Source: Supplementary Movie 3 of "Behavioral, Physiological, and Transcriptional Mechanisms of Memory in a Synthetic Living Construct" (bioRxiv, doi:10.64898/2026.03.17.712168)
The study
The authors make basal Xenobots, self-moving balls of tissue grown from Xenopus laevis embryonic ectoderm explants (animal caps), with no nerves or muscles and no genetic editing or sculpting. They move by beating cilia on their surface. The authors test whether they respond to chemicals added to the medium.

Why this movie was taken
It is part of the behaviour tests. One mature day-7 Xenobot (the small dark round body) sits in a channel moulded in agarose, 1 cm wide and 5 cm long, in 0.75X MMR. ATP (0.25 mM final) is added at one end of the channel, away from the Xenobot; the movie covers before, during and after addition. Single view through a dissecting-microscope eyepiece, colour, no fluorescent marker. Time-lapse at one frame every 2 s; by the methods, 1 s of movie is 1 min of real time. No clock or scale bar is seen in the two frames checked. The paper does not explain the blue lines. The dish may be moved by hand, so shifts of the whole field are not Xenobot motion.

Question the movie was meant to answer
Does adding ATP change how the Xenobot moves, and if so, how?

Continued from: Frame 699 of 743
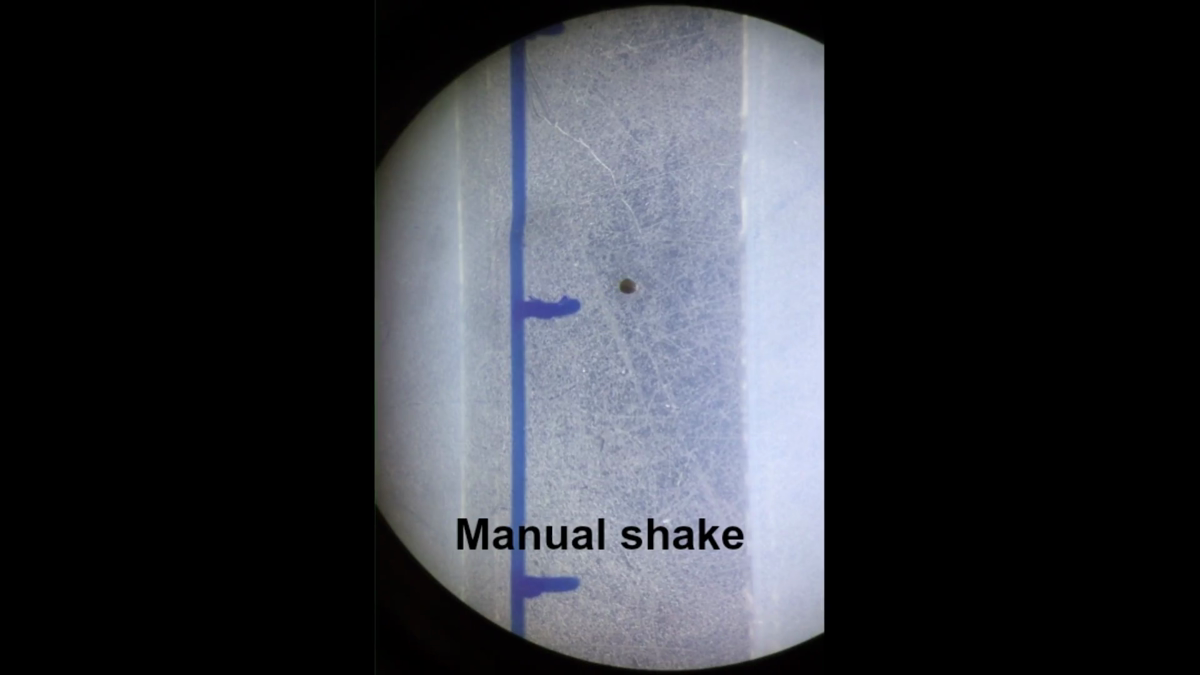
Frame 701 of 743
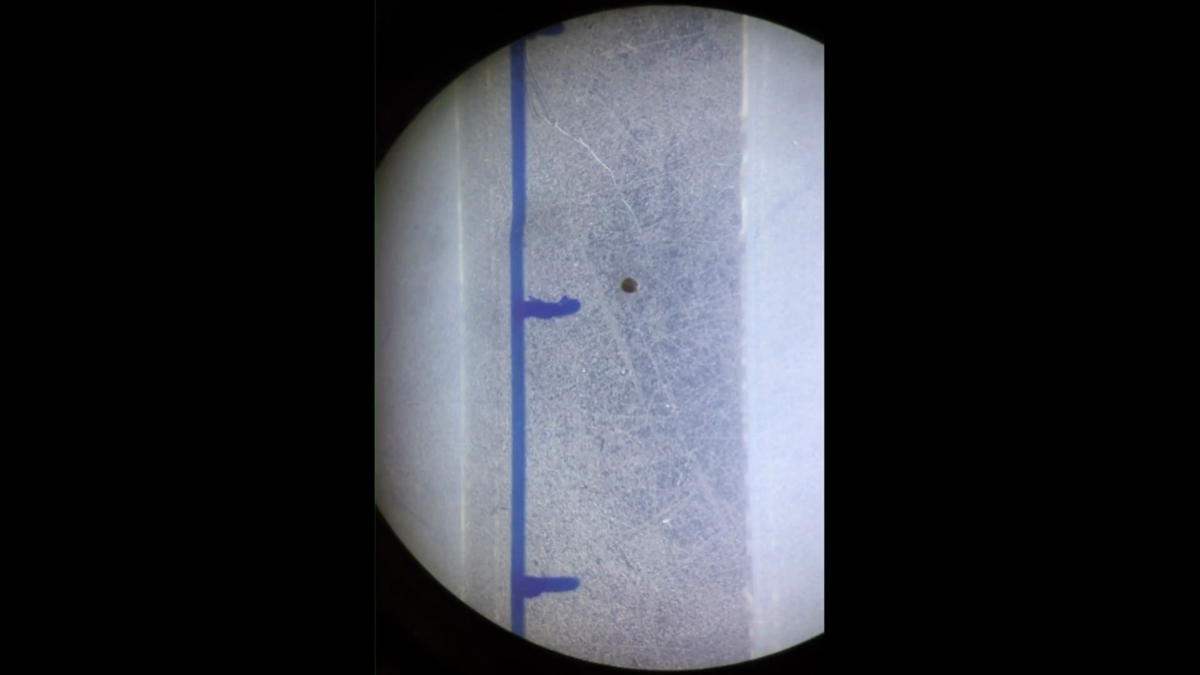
The Xenobot keeps creeping away from the marked side, about an eighth to a seventh of its diameter in 4 seconds, while the floor scratches stay put. That is a little under 20 µm/s, continuing the slow decline since the shake rather than a steady pace. About a minute after the shake, sloshing should have largely died away, so continued movement modestly supports weak ciliary thrust. A slow residual circulation is still possible.

The "Manual shake" caption has gone, but no washout is seen, so ATP probably remains in the medium. If this is swimming, ATP does not oblige every multiciliated cell to stop, which suits cilia that beat but with poor coordination, or a broken mucus or floor hold. The speed is less than half of baseline, perhaps because pushes from different patches partly cancel or clinging mucus adds drag. This step is too short to show whether tight clockwise circling is returning.

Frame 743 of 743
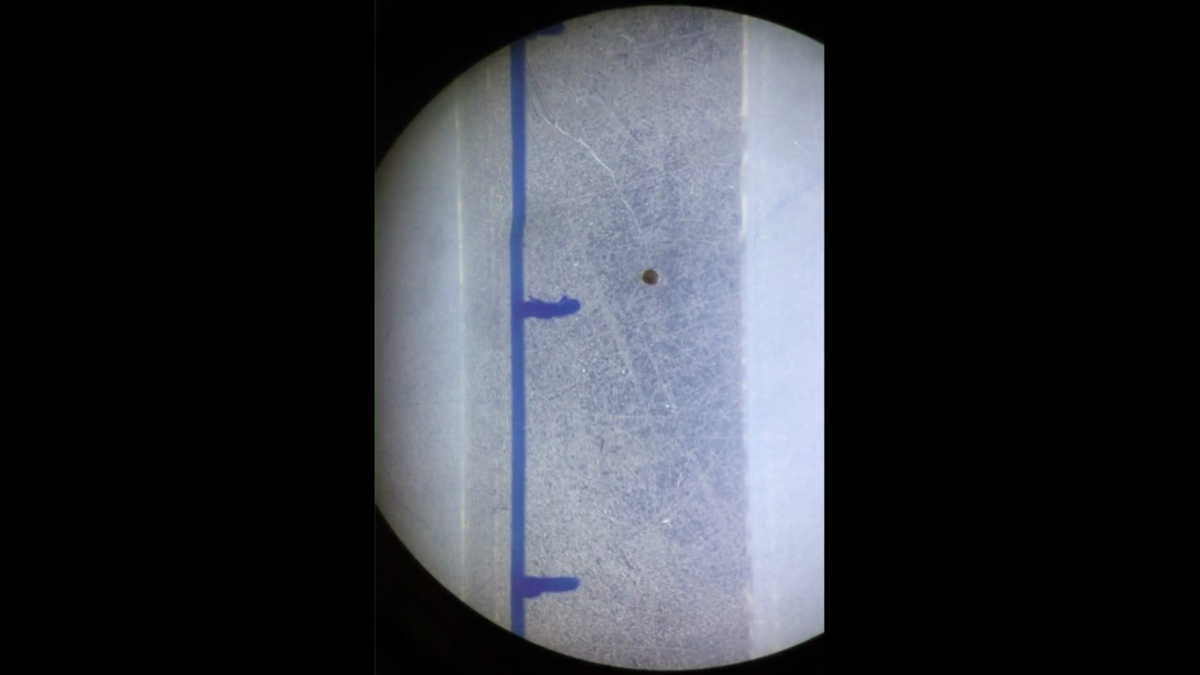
The Xenobot is losing the motility it showed after the shake. It creeps on away from the marked side by only about 1.5 body diameters in 84 seconds, slowing from roughly 17 to 5 µm/s, on a nearly straight path where a baseline swimmer would complete more than a lap. Its rotation has practically ceased too, so the turning torque that defined its baseline gait is absent.

Fading, non-turning movement fits either thrust that is failing or a dying local current. Inertia could not carry so small a body for over two minutes, and the distant strand drifts at only about 4 µm/s throughout, so a channel-wide current is unlikely to be the whole cause. Renewed dragging on the floor could also slow a weak swimmer.

Across the movie, steady circling gives way to a stop within about two minutes of the ATP caption, and normal circling never returns. The best fit is a lasting loss of coordinated thrust, with cilia whose pushes no longer add up, as other ATP-treated Xenobots in this study suggest, perhaps with mucus or floor contact adding resistance. Without a washout or a view of the cilia, this movie does not establish cause or mechanism.

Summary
This Xenobot is a ball of frog ectoderm that probably swims by multiciliated cells beating on its surface, since it has no muscle. Uneven ciliary thrust would make a stiff body circle. From the start to about 4 min 45 s it swam tight clockwise loops, about 70-76 s per lap at roughly 40 µm/s, rotating once per lap so that about the same face always led.

After the ATP caption appeared (about 4 min 45 s), drifting specks show a current away from the captioned end. The loop stretched and shifted that way, and both turning and speed dropped. The body then rallied to its full pace for some 20 seconds and stopped within about 10 seconds, near 6.5 min. It stayed still for about 15.5 min, not even pivoting, with its tissue compact, while a loose strand farther along the channel kept drifting slowly.

A manual shake at about 22 min 15 s displaced it. It moved on along a clockwise-bending, then nearly straight path, slowing continuously from about 32 to 5 µm/s by 24 min 44 s, without circling. Weak ciliary thrust or a local residual flow could explain this. Cilia were never resolved here.

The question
Partly answered. After ATP addition, the Xenobot changed from steady circling (frames 1-143) to a distorted, slowing loop (frames 145-175), a brief rally (about frames 183-191) and a lasting stop (about frames 197-667). The change is clear. It was loss of motility rather than faster swimming or sustained travel toward or away from ATP.

The cause is less clear from this movie alone. It is one animal, with no vehicle control or washout, and ATP's arrival is invisible; tracers had moved only about 2 mm by the stop. Companion recordings help: another Xenobot kept circling after food colouring and then embryo extract were added, so adding liquid need not stop one. In other ATP-treated samples cilia still beat, and beads still stream around a stationary body. That favours lost coordination over arrested cilia. After the shake (frames 669-743) the Xenobot moved but did not resume circling, which argues against firm permanent attachment.

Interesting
1. Turning and speed may be separable. Body rotation fell before the stop, recovered, and then was nearly absent in the last movement after the shake. ATP might affect some ciliated patches more than others. Low confidence, because shearing flow could do this. Test: high-speed imaging of beat across the surface, with tracer beads in the medium.

2. The stop was sudden and lasting, although ATP speeds cilia in human airway cultures [PMC3581098]. A body at full pace seconds earlier was probably uncoordinated or caught, not gradually exhausted. Sustained purinergic signalling, a breakdown product such as adenosine, secreted mucus or floor contact could hold it. High confidence in the stop, low in mechanism. Test: vehicle addition, washout, receptor blockers, non-hydrolysable ATP, adenosine, and calcium and mucus imaging.

3. The baseline loop was almost exactly retraced, with the same face leading, suggesting that fixed ciliary placement and beat direction act as a locked rudder. Good confidence for this individual, over four laps. Test: track many individuals over days, then map their cilia and compare the asymmetry with each one's turning direction and radius.

